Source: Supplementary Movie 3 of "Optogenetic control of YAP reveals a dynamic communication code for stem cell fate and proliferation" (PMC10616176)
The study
The authors vary the level and timing of YAP, a transcriptional regulator, in mouse embryonic stem cells (E14) and measure target gene activity, differentiation and proliferation. Oct4, a pluripotency gene, is one of the targets.

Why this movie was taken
It compares live Oct4 transcription in wild-type cells (left, "WT") and YAP knockout cells (right, "YAP KO"), about 2 days after the start of differentiation according to the text. One Oct4 allele carries a 24xMS2 array, whose RNA forms hairpins bound by a Halo-tagged MS2 coat protein (dye JF549, shown in grey). The coat protein also fills the nucleus, and its level differs from cell to cell; a bright local spot marks nascent RNA at the transcription site. Red circles are the authors' marks for transcription spots. Each frame is a maximum projection of a spinning-disk confocal z-stack (planes 200 nm apart, 8-10 µm in total), one every 30 s for 1 h; time is printed in minutes. Scale bar 10 µm.

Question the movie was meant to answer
How does Oct4 transcription compare between cells with and without YAP, and how does it behave over time in single nuclei?

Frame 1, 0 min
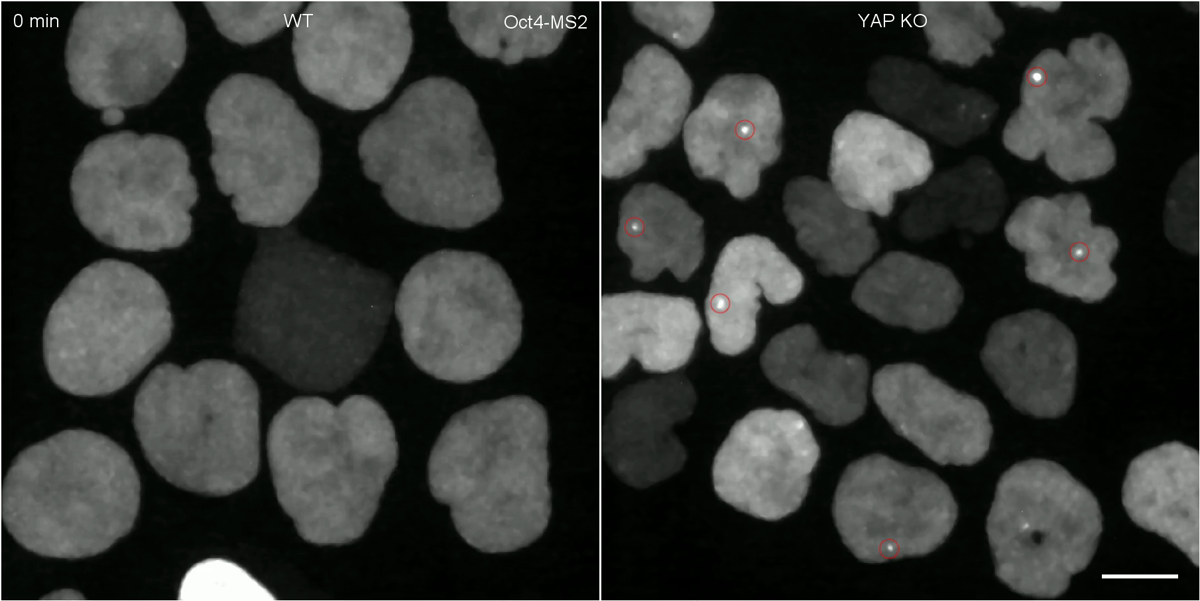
These embryonic stem cells are about two days into leaving pluripotency, a transition in which Oct4, a core pluripotency gene, is normally turned down. YAP does not bind DNA itself; it acts through partners, chiefly TEAD factors, and can raise or lower target gene output. The movie asks what happens to Oct4 when YAP is missing. As polymerases move along the tagged allele, each nascent RNA folds into hairpins that gather coat protein, so spot intensity reports roughly how many transcripts are attached to the gene at that moment. Many mammalian genes fire in bursts, so a nucleus without a spot may be between bursts rather than permanently silent.

At the start, no wild-type nucleus carries a marked site, whereas six YAP knockout nuclei do, each with one, as expected from a single tagged allele. Most knockout nuclei are unmarked, so losing YAP does not keep every allele active at once. This first contrast fits YAP restraining Oct4 during differentiation, though one instant in one field cannot separate more frequent bursts from longer or stronger ones. Diffuse nuclear brightness reflects coat protein level, not Oct4 activity, and a very dim or bright nucleus could make a weak site harder to detect. Several knockout nuclei are deeply lobed; the cause is unclear here.

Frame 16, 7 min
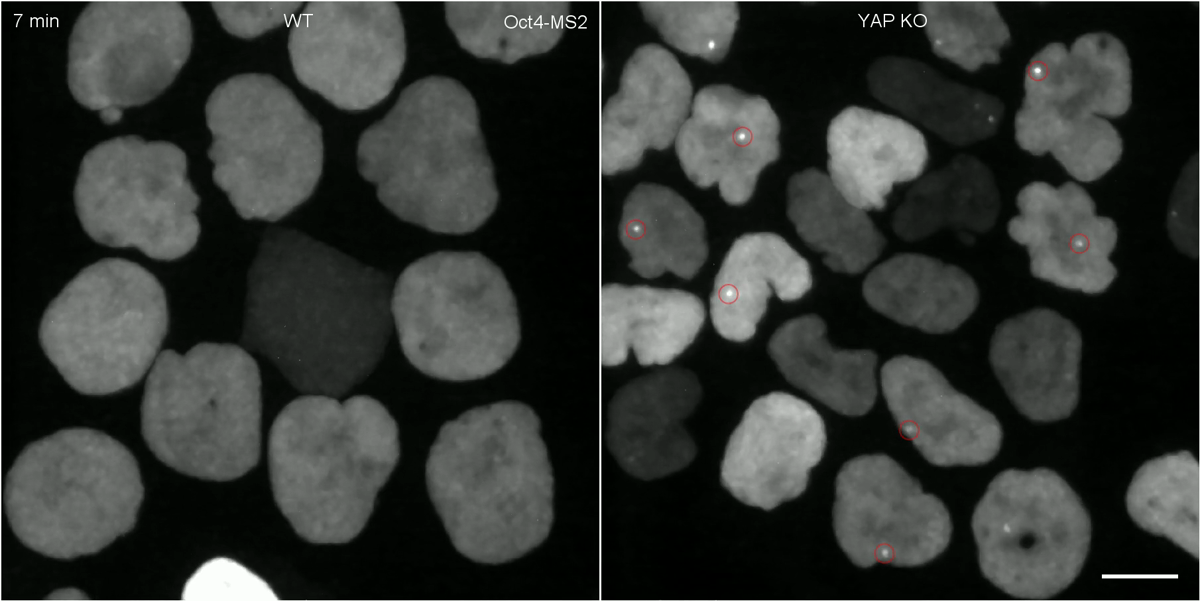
The knockout cells are sustaining Oct4 transcription at individual alleles while output fluctuates. All six sites marked at the start are marked again at 7 min. Oct4 is a short gene of a few kilobases, so a transcript probably remains attached for only minutes; sites this persistent suggest repeated initiation by new polymerases. Intensity still varies: the curved nucleus's site dims and recovers, and the bottom nucleus's site drops out at 1 min and returns by 2 min, perhaps between closely spaced initiations.

Other alleles switch state: an oval knockout nucleus gains a site by 2 min and keeps it, a bean-shaped one is marked only at 1–2 min, and a neighbouring bright nucleus has a marked site at 2–4 min that fades by 5 min. One wild-type nucleus carries a faint mark at 1–2 min, in the same place in three successive frames, so a weak burst is likelier than a detection error.

The marks undercount both genotypes. Bright foci persist in a few unmarked knockout nuclei, including one cut by the field edge, and a fainter one persists in a wild-type nucleus cut by the field edge. These too are probably active sites.

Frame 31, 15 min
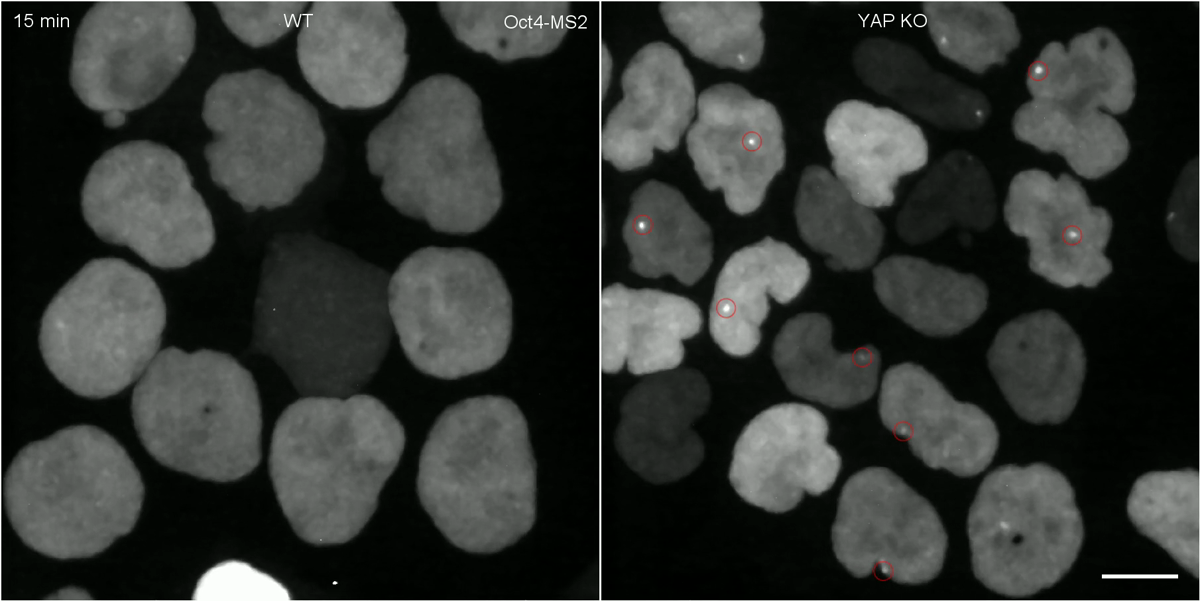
Oct4 alleles in the knockout cells now separate into steady and intermittent ones. Six alleles active at 7 min stay marked throughout, so these promoters keep reloading polymerase, probably in a permissive state that outlasts single initiations. Other alleles work near the detection limit. The bottom nucleus loses its mark at 11 min, shows its site faintly at 12 min and has it clearly again by 14 min. The bean-shaped nucleus marked briefly at 1–2 min has a weak site at 8–10 min, loses it and regains it in the same part of the nucleus by 13 min, which fits one allele firing repeatedly. The bright nucleus fires again for about a minute at 10–11 min; a mark in a dim nucleus at 9–10 min is fainter and less certain.

No wild-type nucleus is marked, although many contain coat protein at levels similar to knockout nuclei with clear sites, so poor labelling is an unlikely explanation. The wild-type nucleus cut by the field edge still shows its faint unmarked focus, so wild-type Oct4 is not wholly silent. Persistent unmarked foci in several knockout nuclei still suggest undercounting. Differences in differentiation stage could contribute to the variation between knockout cells.

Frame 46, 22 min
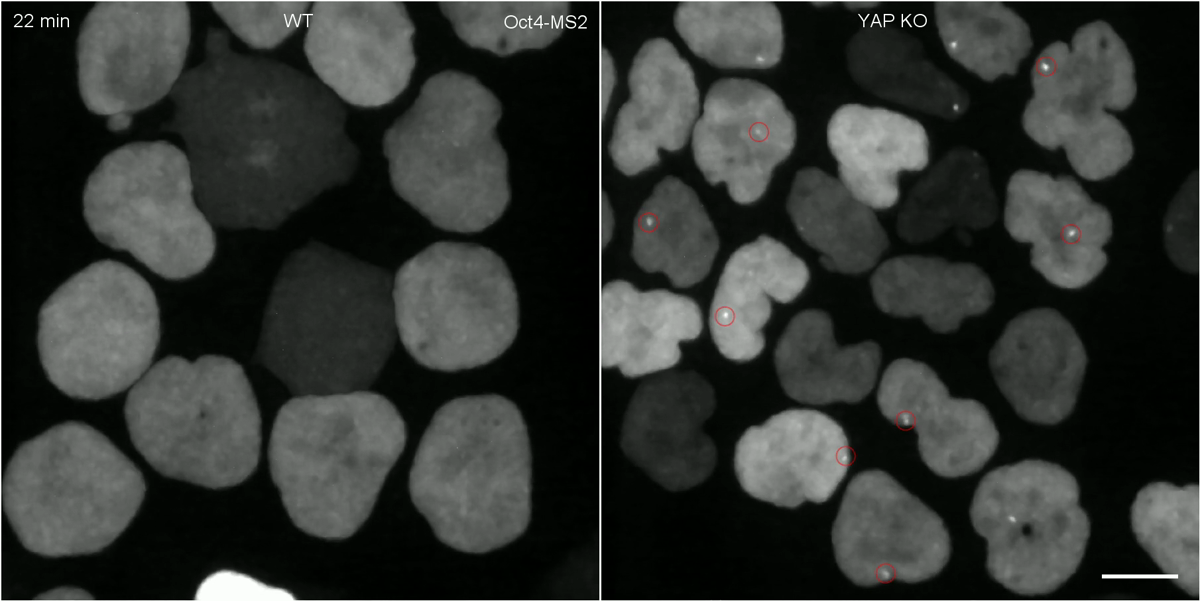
A wild-type cell enters mitosis. From about 15 min coat protein leaks from its nucleus, and by 18–19 min it fills the whole cell, so the nuclear envelope has broken down. Two faint concentrations about 7 µm apart appear at 19–20 min. They are probably the two halves of a spindle, with coat protein partly excluded from the chromosomes between; sister separation so soon after breakdown is less likely. Mitosis generally suppresses transcription, but this cell had no marked Oct4 site to lose. The dim polygonal cell beside it also lacks a distinct nucleus, so it too may be mitotic.

In the knockout, five of the six steady alleles stay marked, while output drifts at two of them: the oval nucleus's site weakens by 20–22 min, and that of the irregular nucleus above it falls to less than half its 15 min level. The sixth allele, in the peanut-shaped nucleus, nearly vanishes at 20–21 min and is bright again by 22 min. The bean-shaped nucleus loses its site by 18 min, and the bottom one loses its mark briefly at 19 min. The bright nucleus's edge is marked again at 22 min.

Two wild-type nuclei each carry a faint mark for about a minute at 16–17 min, so Oct4 firing there is rare and weak but present.

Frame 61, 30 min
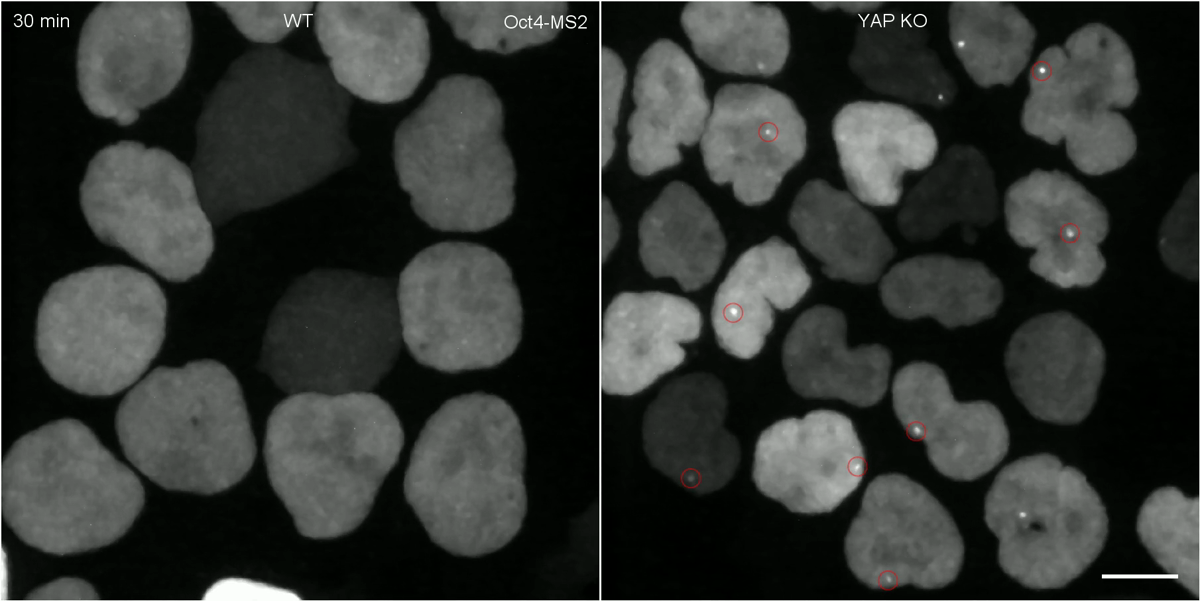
Long activity in the knockout cells can still end: the oval nucleus's site, marked since the start, fades at 27 min and is unmarked at 29 and 30 min, leaving only a faint trace. The decline began before 22 min, and over ten minutes is longer than a gene of a few kilobases should need to clear its last transcripts, so initiation probably waned gradually rather than stopping at once. The irregular nucleus above it loses its mark at 25 min, shows a weak site at 26 min and recovers by 27 min, so a similar decline need not end in silence. Four of the long-active alleles remain marked throughout. The bright nucleus's site returns repeatedly at the same edge, supporting one allele firing intermittently, and a dim nucleus gains a faint site from 28 min.

One wild-type nucleus carries a faint site at 26–29 min, unmarked by 30 min, in the same place where it was marked at 16–17 min. This recurrence makes repeated weak bursts likelier than detection errors, so wild-type Oct4 is probably rarely and weakly active, not locked off.

The mitotic cell's two concentrations fade by 26 min without a cleavage furrow or daughter nuclei, further weakening the sister-separation reading; the spindle may have rotated or left the imaged depth.

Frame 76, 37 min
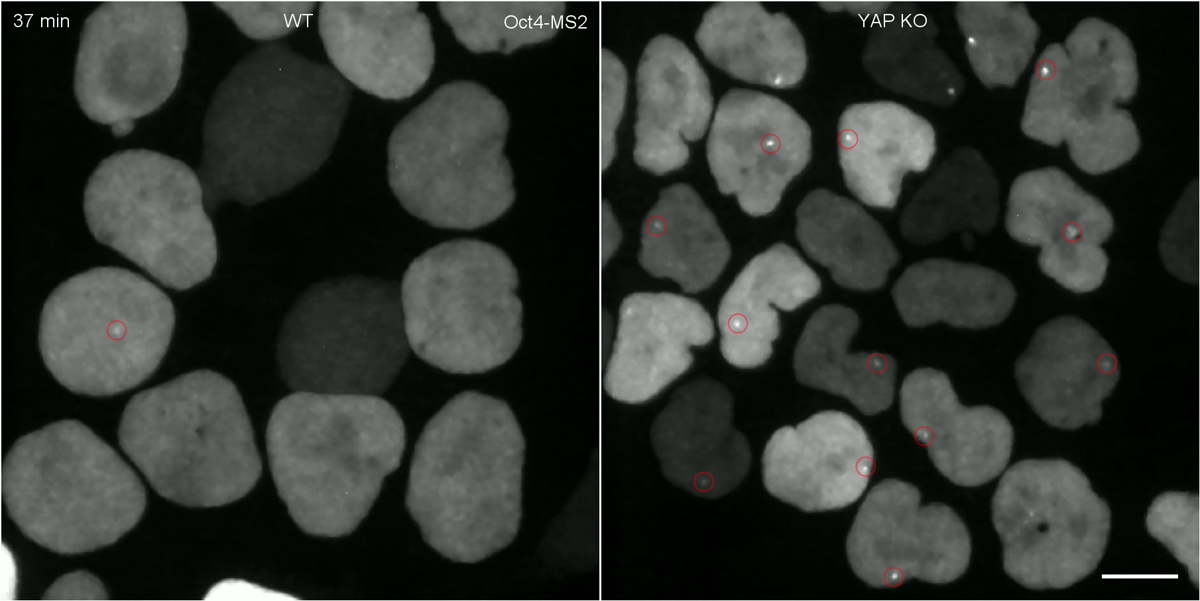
More YAP knockout alleles switch on, raising the marked sites from eight to twelve. Seven stay marked throughout, so the rise comes from intermittently active alleles. A round nucleus is marked briefly at 33 min and steadily from 34 min, the bean-shaped nucleus gains a site by 34 min and a bright heart-shaped one by 36 min; these persist, suggesting several initiations. The oval nucleus that fell quiet at 29 min is weakly marked again at 37 min in its old position, so its silence was a long pause rather than permanent shutdown. The staggered starts fit independent bursting rather than one shared trigger, with YAP loss probably making firing likelier.

Weak sites inflate the apparent on-off switching: the dim nucleus is unmarked at 35 and 36 min, yet its faint focus remains, so that gap is not full silence. Meanwhile an unmarked focus in a large knockout nucleus dims strongly by 37 min, so circles miss some falls as well as gains.

One wild-type nucleus carries a faint mark at 37 min, close to where it was marked at 16 min, again suggesting rare, weak firing. Both dim wild-type cells still show no distinct nucleus or daughter nuclei, so neither has visibly completed mitosis.

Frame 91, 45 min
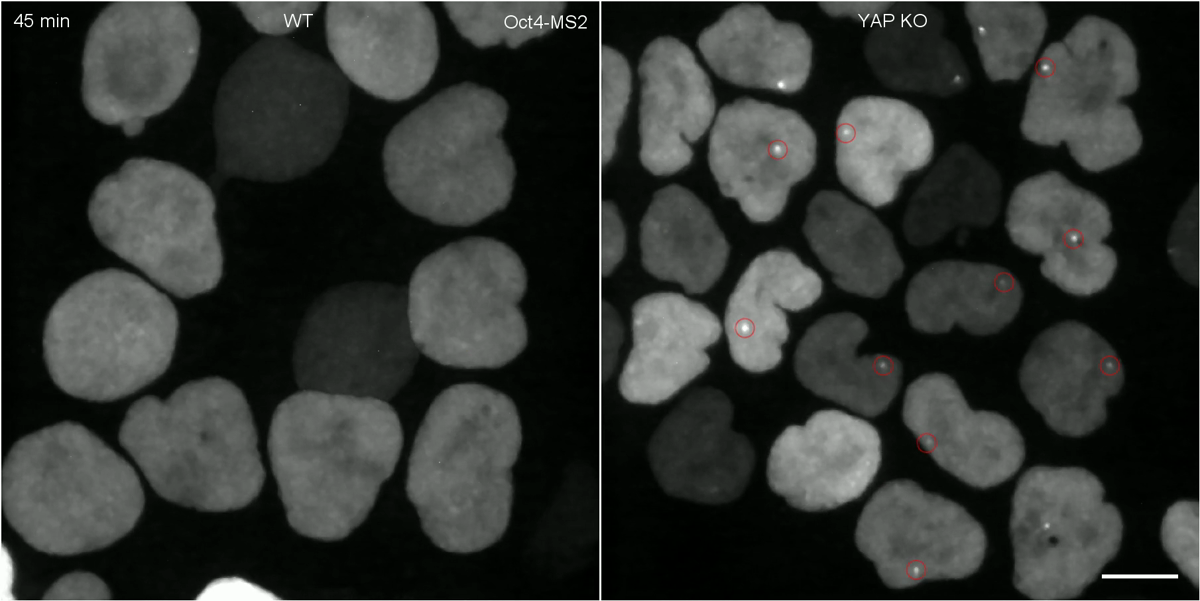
Oct4 alleles in the knockout cells keep firing, but the intermittent ones turn over, taking marked sites from twelve to ten. The bright nucleus's edge site fades by about 40 min, and the dim nucleus's disappears by 41 min, as expected when initiation pauses and the last transcripts leave. The reawakened oval nucleus is marked only at 37–38 and 40–42 min. Another oval nucleus, beside the round one, starts firing by 44 min, while its neighbours do not change in step, supporting independent bursting. The peanut-shaped nucleus's site dims below the marking limit near 43 min and returns by 44 min. Eight alleles stay visibly active throughout, including that of the most deeply lobed nucleus, which is merely unmarked at 41 min. The unmarked focus in the large lower nucleus stays weak until about 40 min and then strengthens, so its earlier dimming was a lull.

The wild-type site marked at 37 min is gone by 39 min. Another nucleus carries a faint site at 39–43 min, then fades, consistent with a weak burst of a few minutes. The unmarked focus in the wild-type nucleus at the field edge is visible again from about 42 min. Neither dim wild-type cell has re-formed a distinct nucleus, though one is rounder, as mitotic cells often are.

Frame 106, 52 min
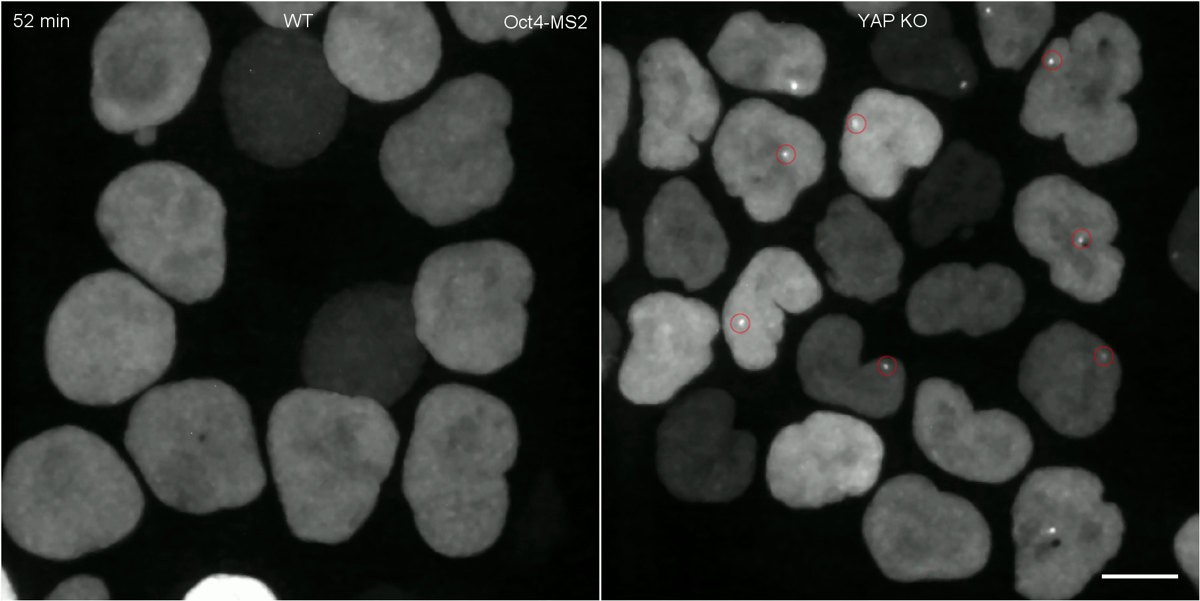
Several knockout Oct4 alleles pause at different times, taking marked sites from ten to seven. The peanut-shaped nucleus loses its weakening site by 49 min. The bottom nucleus's site lasts through 51 min but has no visible focus by the end of the 52nd minute. Its earlier dropouts were short, so this too may be a pause. The site that began at 44 min in an oval nucleus is visible but unmarked at 46 min, marked intermittently until 51 min, then missing at 52 min. Alleles going quiet one by one fit polymerase initiation lapsing locally.

Other promoters keep reloading: the round nucleus's site dips near 47 min and is back by 48 min, and six sites stay marked throughout. Strong unmarked foci persist in the top and lower right nuclei, so seven undercounts active alleles.

The wild-type nucleus that fired at 39–43 min is marked again in the same place at 45–46 min, so this allele probably resumed weakly. The wild-type nucleus at the field edge brightens its unmarked focus to the level of moderate knockout sites by 46–50 min, so some wild-type alleles still fire for minutes at a time. The upper dim wild-type cell retracts a pointed process and rounds up by 49 min, consistent with mitotic rounding, but neither dim cell visibly divides.

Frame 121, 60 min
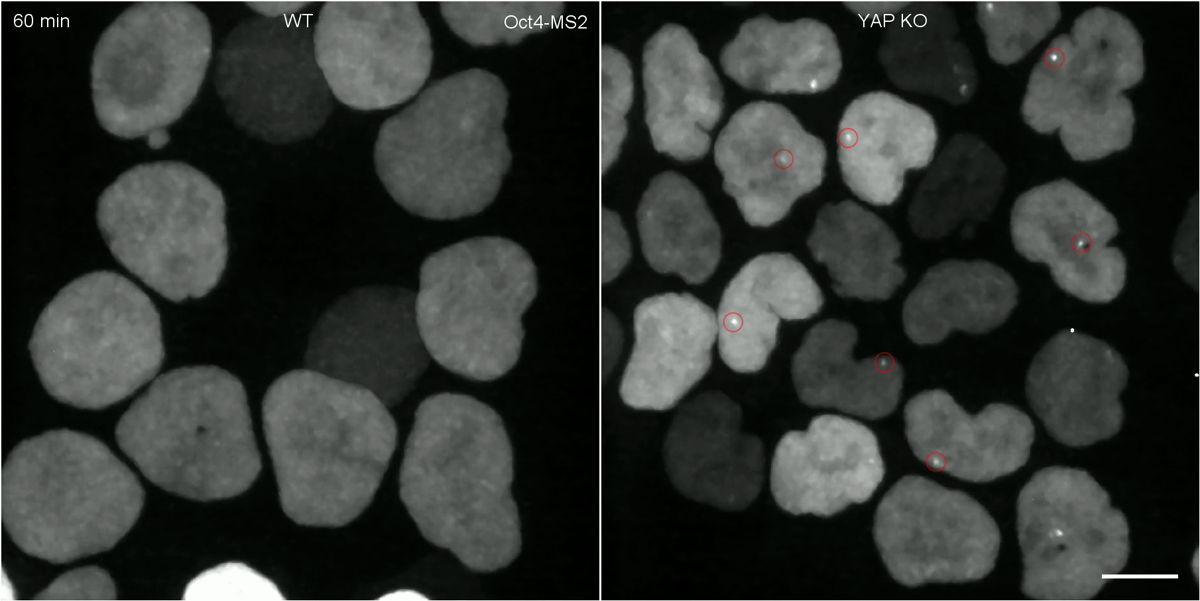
YAP knockout cells hold a similar overall level of Oct4 firing while individual alleles turn over: seven sites are marked at both 52 and 60 min, with a peak of eleven at 56 min. The peanut-shaped nucleus's allele restarts by 53 min and strengthens to the end, whereas the round nucleus's site persists through 59 min and is unmarked at 60 min. The irregular nucleus beside the heart-shaped one drops abruptly after 56 min, partly recovers by 58 min and ends weaker, so polymerase loading is faltering rather than declining smoothly. The oval nucleus to its lower left shows a faint site at 54 and 56–59 min where its strong site once stood, probably the same allele in weak bursts. The bottom nucleus has only one faint mark, at 56 min, so its pause is outlasting earlier ones.

No wild-type nucleus is marked, though the one cut by the field edge keeps a visible unmarked focus that peaks near 56 min and then fades. Neither dim cell visibly divides. Across the hour, knockout alleles fire more often, more strongly and for longer, consistent with YAP restraining Oct4, although one field cannot show whether YAP acts directly or through slower differentiation.

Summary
These embryonic stem cells are about two days into differentiation, when Oct4 is normally turned down. Each nascent Oct4 RNA from the tagged allele gathers coat protein, so a nuclear spot reports transcripts still attached to the gene.

Without YAP, many alleles keep firing. Marked sites number six at 0 min, eight at 15 and 30 min, twelve at 37 min, ten at 45 min and seven at 60 min, averaging about eight. Four nuclei marked at the start stay marked for almost the whole hour, so their promoters probably reload polymerase repeatedly. Others switch independently: the oval nucleus's strong site wanes over more than ten minutes, is unmarked from 29 min and later returns weakly in the same place, while the heart-shaped nucleus starts at about 36 min and stays on with brief unmarked gaps.

Wild-type alleles fire rarely and weakly. Four nuclei carry faint marks lasting from one to four minutes, three of them more than once. An unmarked focus in a wild-type nucleus cut by the field edge is visible for much of the hour. One wild-type cell enters mitosis at 15–19 min.

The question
YAP knockout cells transcribe Oct4 in more nuclei, more often, more strongly and for longer than wild-type cells: about eight marked sites per frame against 0.2. Coat protein levels overlap between genotypes, so poor labelling is an unlikely explanation. Single knockout alleles range from nearly continuous to intermittent and do not switch together.

The movie answers clearly for this pair of fields, but only partly in general. Unmarked foci occur in both genotypes, mostly in nuclei at the field edge and more brightly in the knockout, so counts are approximate. It cannot show whether YAP represses Oct4 directly or its loss delays differentiation. In mouse embryonic stem cells YAP with TEAD2 has been reported to activate Oct4 [PMC7367178], so any repression here may depend on stage or be indirect.

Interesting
Weak wild-type bursts recur in the same nuclei and places: 16 and 26–29 min in one, 16 and 37 min in another, 39–43 and 45–46 min in a third. Differentiating cells may keep Oct4 in a state that still permits occasional initiation. Confidence is moderate, because the spots are near the detection limit; longer imaging with DNA FISH to locate the allele would test it.

Many active knockout alleles lie about 1 µm from the nuclear outline. About a third of a nucleus's projected area is that close to its edge, and the same few nuclei recur, so confidence in a preference for the periphery is low. Lamin labelling with three-dimensional DNA FISH, in active and silent alleles, would test it.

Knockout nuclei have a little over half the projected area of wild-type nuclei and are often more deeply lobed. YAP loss could alter cell spreading, cytoskeletal tension or lamina stiffness. The difference is clear here, but its cause is unknown and clone or density effects are possible. Volume measurements, actin and lamin staining, and YAP re-expression would help.

The wild-type cell that lost its nuclear envelope has no re-formed nucleus some 40 min later, and its dim neighbour lacks a distinct one all hour. Mitosis may be delayed, perhaps by light or dye. Confidence is low without a chromosome marker; a histone reporter and lower light dose would test this.

